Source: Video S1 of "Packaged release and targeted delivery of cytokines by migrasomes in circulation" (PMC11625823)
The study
The authors use mice injected with lipopolysaccharide (LPS), a bacterial product that provokes inflammation, to study how monocytes in the blood behave and how they release signalling proteins (cytokines). They combine imaging in living animals with work on isolated cells.

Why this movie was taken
It is part of the basic description of circulating monocytes in a living animal. A mouse received LPS (12 mg/kg, into the abdomen); 2 h later a PE-conjugated anti-CCR2 antibody and WGA-AF647 were injected into a vein. The mouse was anaesthetised, the liver exposed, and vessels near its surface imaged by spinning disk microscopy. Yellow is CCR2, used to label monocytes and anything derived from them; cyan is WGA, which labels blood vessels. Single panel, 10 frames, one every 90 s; the printed clock (min:s) runs from 00:00 to 13:30. Scale bar 10 µm.

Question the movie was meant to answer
How does CCR2-labelled material inside a liver blood vessel look after LPS, and what, if anything, changes in its shape, position and distribution over time?

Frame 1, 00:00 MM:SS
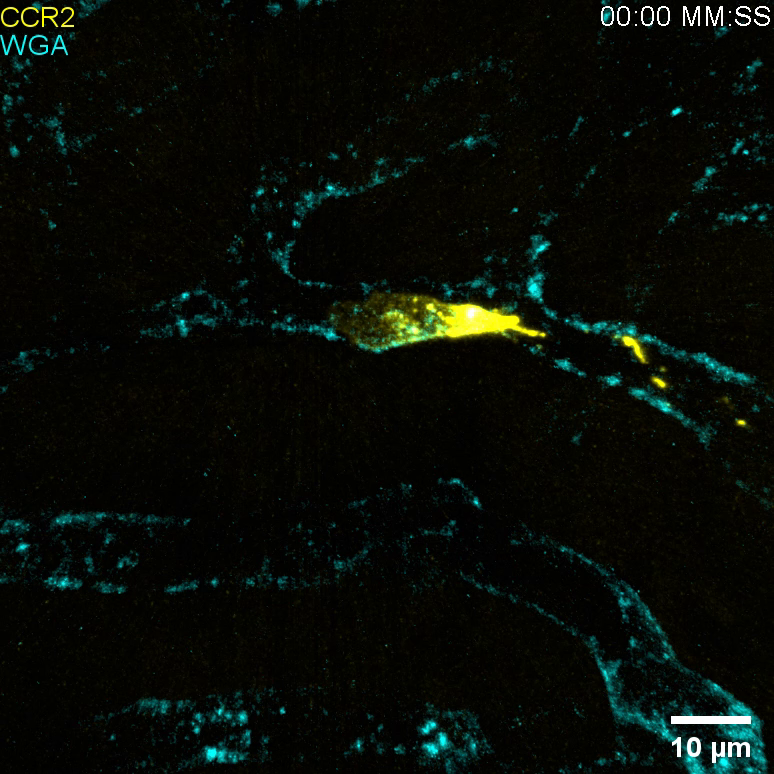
The system is a monocyte inside a liver sinusoid, a capillary about as wide as the cell. WGA binds endothelial surface sugars and outlines the vessel walls, while the dark tissue between them is mostly unlabelled hepatocytes. Inflammatory monocytes carry CCR2, the receptor for the chemokine CCL2; in other work, LPS raises CCL2 and makes endothelium more adhesive, so monocytes slow, stick and crawl. The movie asks whether this cell moves, and whether CCR2-bearing material leaves it and what becomes of that material.

The monocyte is already elongated and polarised, about 25 µm long, and fills much of the lumen close against the wall. Its broad end carries weak, punctate CCR2, whereas the narrow end is intensely labelled and draws out into a thin process. This resembles a crawling cell with its receptor gathered at the rear, so the broad end is probably the front, but one frame cannot show direction. Antibody cross-linking could also help cluster or internalise CCR2.

Beyond the process, separate CCR2-positive pieces, a short rod and smaller spots, lie between the vessel walls. Their alignment with the tail suggests that the monocyte left them behind, perhaps as broken retraction fibres or migrasomes. Fragments from another cell, or a connection too thin to see, remain possible.

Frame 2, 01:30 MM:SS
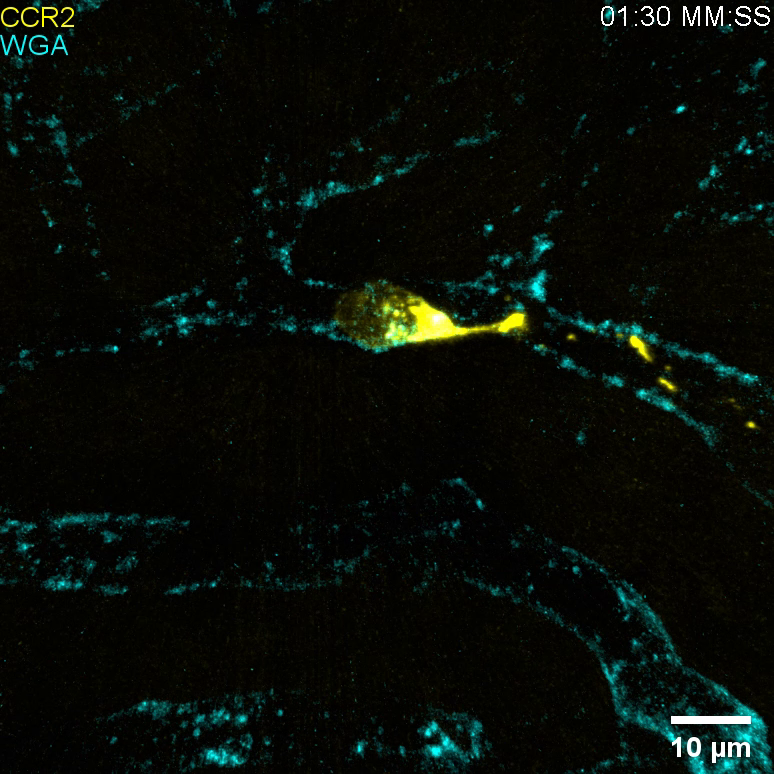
The monocyte is drawing in its rear while part of that rear stays behind, still joined by a thin strand. The body has shortened from about 23 to 15 µm and rounded up, and the broad end has scarcely advanced, so this is a change of shape rather than net crawling. The CCR2-rich rear has divided into a mass on the body and a knob about 3 µm wide, linked by a labelled tether about 5 µm long.

Probably actomyosin contraction pulls the rear inward while adhesions to endothelium hold the knob; blood flow dragging on the membrane could also stretch the tether, but flow direction is unknown. The knob is not yet free.

The earlier fine process is gone, and a small CCR2-positive spot now lies just beyond its former tip. It may have pinched off, but 90 s sampling cannot exclude arrival from elsewhere. The older fragments keep their places along the wall, apart from a shift of about 1 µm, partly shared by the tissue, so they are probably attached.

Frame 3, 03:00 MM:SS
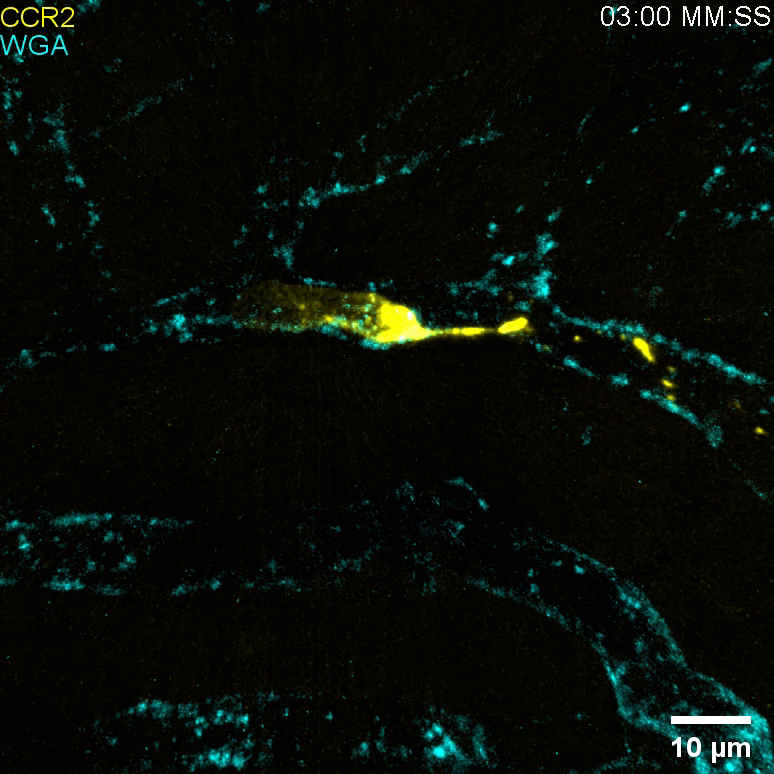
The monocyte now advances along the sinusoid, broad end first, which confirms that this end is the front and the CCR2-rich end is the rear. The front has moved about 12 µm in 90 s and the body has lengthened from 15 to about 24 µm, while the dense rear mass has followed by only 3–4 µm. The cell therefore alternates shortening and extension, probably through actin-driven protrusion followed by contraction, although flow could help push the body.

The knob has held its place against the vessel, so the departing cell has stretched the tether from about 5 to 9 µm. This favours adhesion of the knob to the endothelium. The tether now carries a CCR2-rich swelling beside a very thin stretch; membrane tubes under tension often bead this way, and it could break here, but it still looks continuous.

Farther behind, one short fragment now appears as separate spots, perhaps by similar beading. The trail lies opposite the direction of travel, strengthening the idea that this monocyte deposited it.

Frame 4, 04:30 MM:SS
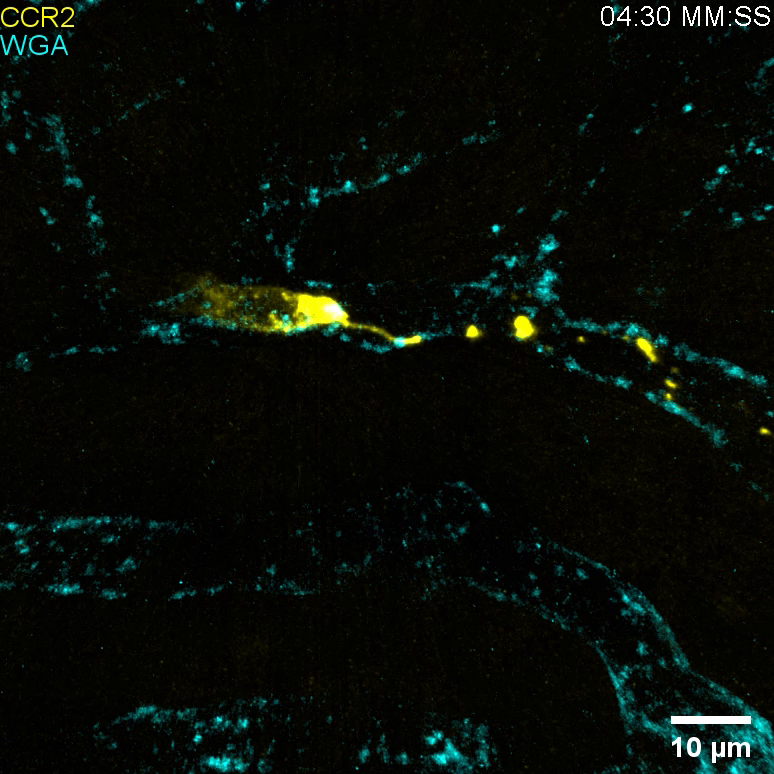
The monocyte has broken its stretched tether and left two pieces of CCR2-rich membrane behind. The former knob and the swelling on the tether remain near their previous places, now about 6 µm apart with no visible strand between them. The swelling has become round and the knob has shortened from about 4.3 to 3.2 µm and thickened, as membrane does when tension is released; the knob already shows two overlapping lobes. It also sits slightly farther back, consistent with recoil. A link too thin to detect remains possible. This is the clearest evidence so far that the trail comes from this cell.

Meanwhile, the dense rear has moved forward about 9 µm and the front about 7 µm, so the body is slightly shorter: contraction now brings the rear along with the front.

A new curved tether, about 9 µm long, ends in a CCR2-rich rod beside WGA-labelled wall, where the rear mass lay 90 s ago. Probably another adhesion has held there, so shedding may repeat as the cell crawls. The older fragments barely move, supporting firm attachment.

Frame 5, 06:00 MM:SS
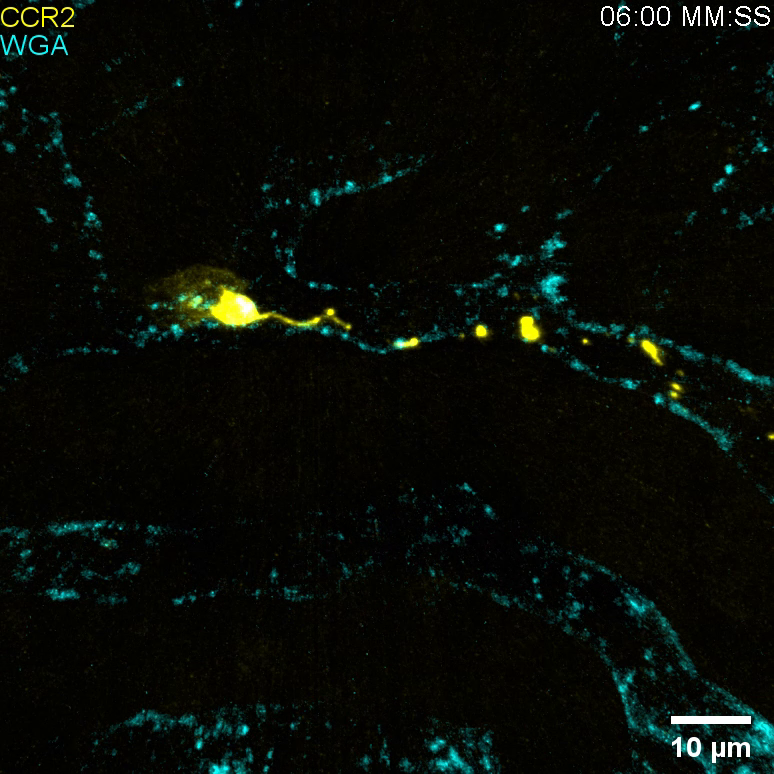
The monocyte is in another contraction phase and has released a third piece of membrane. Its CCR2-rich rear has moved forward about 11 µm while the front has gained only a few, so the body has shortened from roughly 21 to 14 µm and become broader. This repeats the earlier shortening and supports a cycle of extension followed by rear retraction, probably driven by actomyosin.

The cell, about 7 µm across, has entered a stretch where the two WGA-labelled wall lines lie only about 4 µm apart. Its weakly labelled part spreads roughly 4 µm past one line, which stays in place, so part of the cell probably lies over or under that wall or in the mouth of a side branch.

The rod beside the wall has stayed put, and a gap of about 6 µm now separates it from the cell's tether, so that link has probably broken. The monocyte still trails about 11 µm of tether, now kinked, with a small bead at the bend and another at its tip. The kink suggests slack after breakage, or a weak hold on the wall at the bead; these beads may be the next pieces shed.

The knob's two lobes are now more distinct, perhaps because it is reshaping or rotating. The pieces remain lodged in sequence along the cell's path, which argues against flow sweeping them away.

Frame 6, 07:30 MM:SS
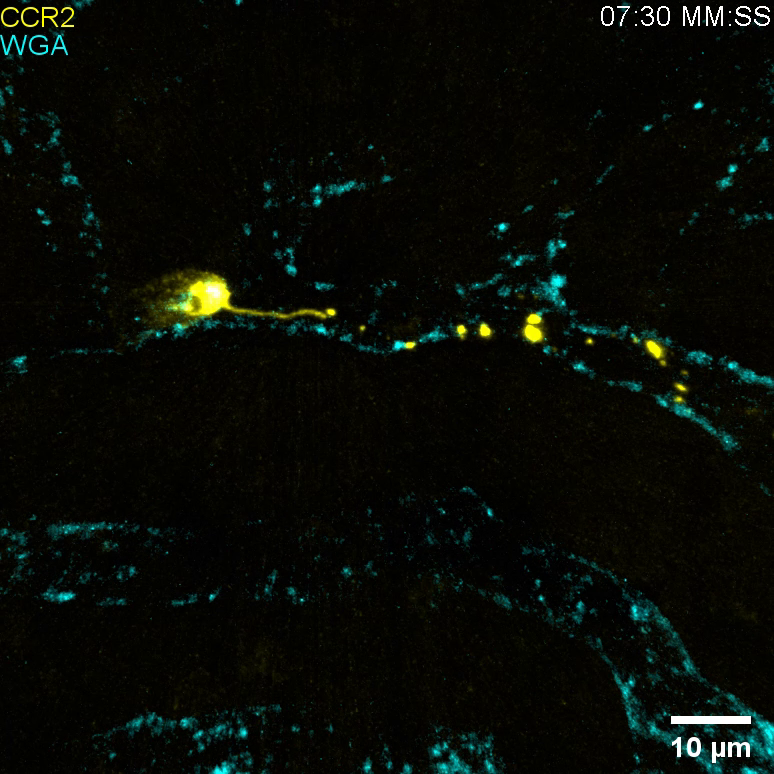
The monocyte continues to crawl, more slowly: front and rear each advance only a few micrometres, so the body neither lengthens nor contracts much. Its tether has been pulled almost straight and stretched from about 9 to 13 µm between the rear and the bead that marked the bend. Because that bead has barely moved, it was probably a hold on the wall rather than slack.

The bead is now the tether's end, because the tip beyond it has come off as a small separate spot about 4 µm behind. This is a fourth, smaller release, again at a beaded site.

The shed pieces are still changing. The two-lobed knob has resolved into two rounded bodies nearly or fully apart, perhaps as membrane tension divides it. The rod on the wall has shortened by half and lost about half its CCR2 signal. A new bright body, carrying almost exactly as much signal as the rod lost, has appeared about 6 µm farther from the cell, next to the former tether swelling and beside a faint spot that was already there. The rod has therefore probably divided, and one part has travelled along the vessel and lodged again; a focus change is less likely, because the neighbouring pieces kept their brightness. Not every shed piece is firmly held.

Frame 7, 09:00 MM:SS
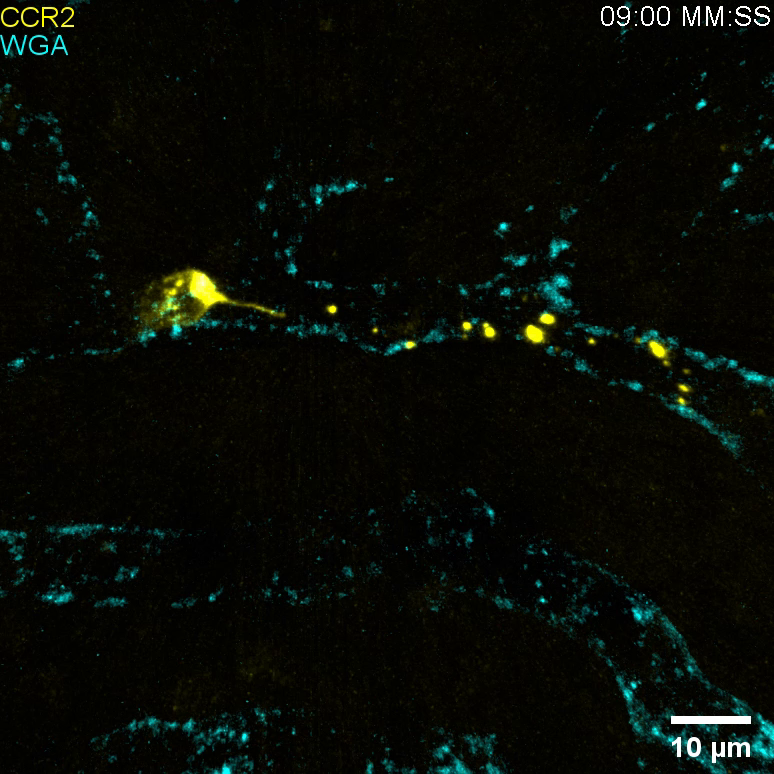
The monocyte has broken its tether again, leaving a fifth piece of CCR2-rich membrane. The bead that ended the tether is now a separate round body in almost the same place, supporting the idea that it was held there. The tether, now tapered and beadless, has shortened from about 13 to 8 µm. The rear has advanced only 1–2 µm, so the cell has probably drawn the remaining membrane back by recoil or contraction and sheds only part of what it pulls out.

The front has not advanced, and the body is rounder and compact, suggesting a pause after contraction. The dense rear CCR2 tapers into the tether, and brighter puncta have appeared farther forward, perhaps endosomes carrying receptor and antibody, or surface clusters coming into focus.

The two knob-derived bodies have separated further, and a small bud now shows on the former tether swelling. One of the knob bodies and the smallest recent spot have shifted 1–2 µm away from the cell, more than the nearby wall, so their attachment may be loose. The part of the rod that seems to have moved in the previous interval went the same way, so flow in that direction is plausible, although nothing here shows the blood moving.

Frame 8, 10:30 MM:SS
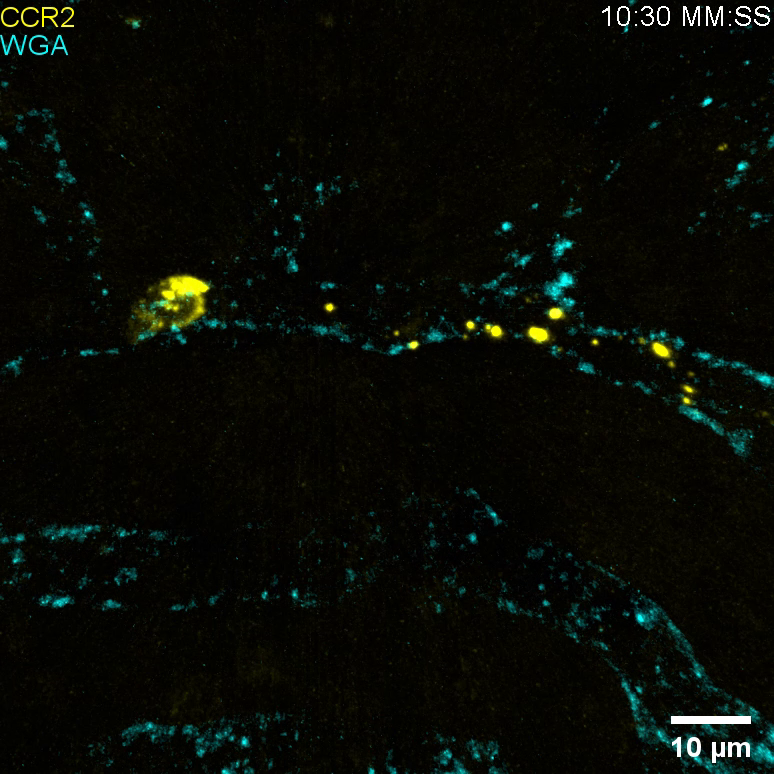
The monocyte has probably taken its last tether back into the body instead of shedding it. The roughly 8 µm tether has gone and no new CCR2-positive piece lies along its former course, so membrane no longer held at its tip probably recoiled or was pulled in by contraction. A fragment carried off by flow, or a tether out of focus, could look the same over 90 s; WGA in a neighbouring branch has faded in this interval, so focus may be changing, although the shed bead near the tether's course stays sharp.

The cell is now compact and blunt at the rear, and both ends have advanced only 1–2 µm, so the pause continues. CCR2 has spread from the tapered rear into a clumped cap along one side, with a clearer rim and brighter puncta. The cap lies 1–2 µm beyond the WGA line of the nearby wall, so the cell still straddles that wall or a branch opening. Returned tether membrane may contribute to the cap, as may endocytosis or cell rotation.

Most shed pieces hold their places, but the smallest recent spot has moved another 2–3 µm away from the cell while the neighbouring rod barely shifted, strengthening the case for loose attachment. The two knob-derived bodies have also separated by about another 1 µm.

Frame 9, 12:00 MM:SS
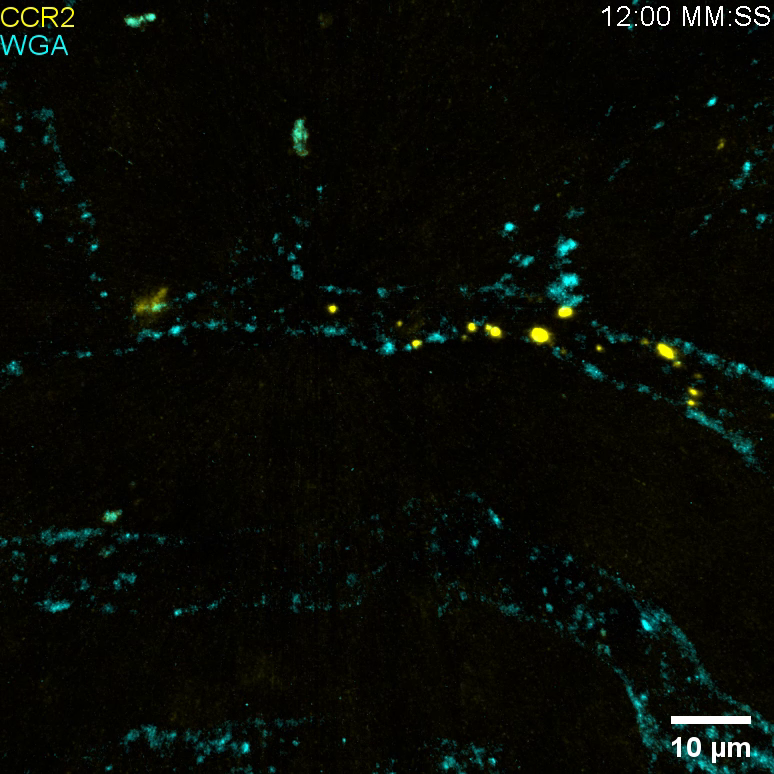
The monocyte has largely left the imaged plane, while the membrane it shed stays in the vessel. Where a bright, compact cell sat 90 s ago, only a faint CCR2 patch about 4 µm across remains, in the region of its front half. The cell may have detached into the flow, or crawled deeper or into a connecting sinusoid, leaving either a last piece of membrane or a glimpse of its out-of-focus edge; its earlier spread past the vessel's wall line makes a move out of this plane plausible. Focus has probably shifted too: the nearby upper wall is clearer, and objects carrying both signals, possibly autofluorescent, have appeared or brightened outside this vessel. Death or exit into tissue cannot be inferred.

The CCR2-positive pieces remain bright and in order, showing that they persist without a connection to the visible cell body. Most shift less than 1 µm. The two knob-derived bodies separate by nearly 1 µm more: the farther one moves about 1.1 µm, while the WGA-labelled wall beside it moves about 0.5 µm in the same direction. Tissue movement therefore explains only part of its shift, and it may still be creeping along the wall or turning about a loose attachment.

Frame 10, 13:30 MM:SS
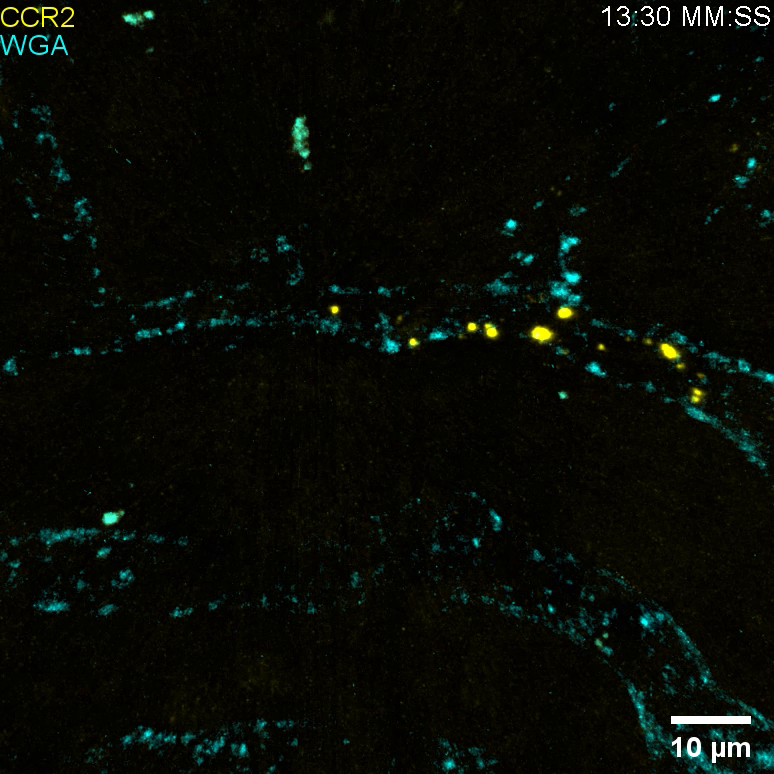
The monocyte has now disappeared completely from this stretch of sinusoid, leaving only the membrane it shed. The faint CCR2 patch has gone, and both WGA-labelled walls can be followed where the cell body paused. Because the patch did not persist like the attached pieces, it was more likely the edge of a departing or out-of-focus cell than a final deposit. Whether the cell entered the flow or crawled out of the imaged plane remains unresolved, especially as continuing changes in objects carrying both signals suggest that focus is still drifting.

The larger CCR2-positive pieces remain bright and in the same order, mostly within about 0.5 µm of their earlier places, so probably endothelial adhesion still holds them. The two knob-derived bodies have stopped separating. The smallest recent spot has dimmed, perhaps through focus. No neighbouring cell is visibly taking up the pieces, and the movie cannot show whether they carry or release cytokines.

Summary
After LPS, a CCR2-positive monocyte crawls along a liver sinusoid and leaves adherent membrane behind it. The front advances about 25 µm by 10:30, with strong CCR2 at the rear. The body shortens at 01:30, extends at 03:00 and shortens again by 06:00, suggesting alternating protrusion and rear contraction, probably actomyosin-driven.

Rear membrane held at points on the vessel wall is drawn into tethers as the body leaves. These bead, stretch and break, giving two pieces by 04:30, a third by 06:00, a small fourth by 07:30 and a fifth by 09:00. Pieces also divide: the first knob becomes two, and by 07:30 the rod has probably split, with one part lodging about 6 µm farther from the cell. By 10:30 the cell is compact, its last tether probably withdrawn, and CCR2 has redistributed into a cap. From 06:00 the body extends past one wall line, so it is partly outside this optical plane or at a branch. The cell is nearly gone from view at 12:00 and gone at 13:30, entering flow or another plane; the trail remains. Fragments already present at 00:00 may be earlier deposits from this cell.

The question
CCR2-labelled material begins mainly as an elongated, rear-polarised monocyte, plus a few fragments. It ends as a line of separate rods and spots, roughly 1–3 µm across, along the vessel. The movie clearly answers how shape, position and distribution change: frames 01:30–03:00 show tether formation, 04:30–09:00 successive releases, and 10:30–13:30 persistence after the cell leaves view. Most pieces move little relative to the walls, so they are probably attached; a few, including part of the rod, one knob body and the smallest spot, shift away from the cell and are held more loosely.

The answer is partial for mechanism: 90 s sampling misses the breaks, and very thin links could be invisible. Without an untreated mouse, the movie cannot attribute shedding to LPS. It shows nothing about cytokines, although a companion movie of the same study (Video S2) shows TNF-α label in a monocyte's rear, tethers and similar pieces.

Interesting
1. The monocyte's tethers tend to break near beads or fixed points, so endothelial adhesion may set where pieces form. I am fairly confident of the pattern, less of the cause. In other cells, a rise in membrane tension can start swellings on retraction fibres that tetraspanins then stabilise (PMC9950420). Faster imaging with integrin blockade or altered flow would test adhesion here; the pieces could be migrasomes or broken retraction fibres, which tetraspanin labelling and electron microscopy could help separate.

2. CCR2 lies mainly at the rear during crawling but forms a cap and puncta during the pause (09:00–10:30). Shedding might therefore remove receptor selectively. The change is clear; its meaning is uncertain, because antibody cross-linking, endocytosis or rotation could cause it. Rear concentration may not be general: in Video S2, CCR2 covers the body and front while the pieces carry little, and another chemotactic receptor stays evenly spread on migrating THP-1 cells (PMC2855346). Fab fragments or a CCR2 reporter, with a general membrane dye, would test this.

3. The pieces away from the wall show little WGA, although the cell's dense rear, from which they are drawn, carries strong WGA signal until about 09:00. Bright CCR2 is unlikely to hide it, because the rear shows both. The shed membrane may differ in surface sugars, or the rear may hold internalised WGA that is not shed; spill-over from very bright CCR2 label in the rear is also possible. My confidence is low; separate, unsaturated channels and WGA staining of isolated pieces would decide.

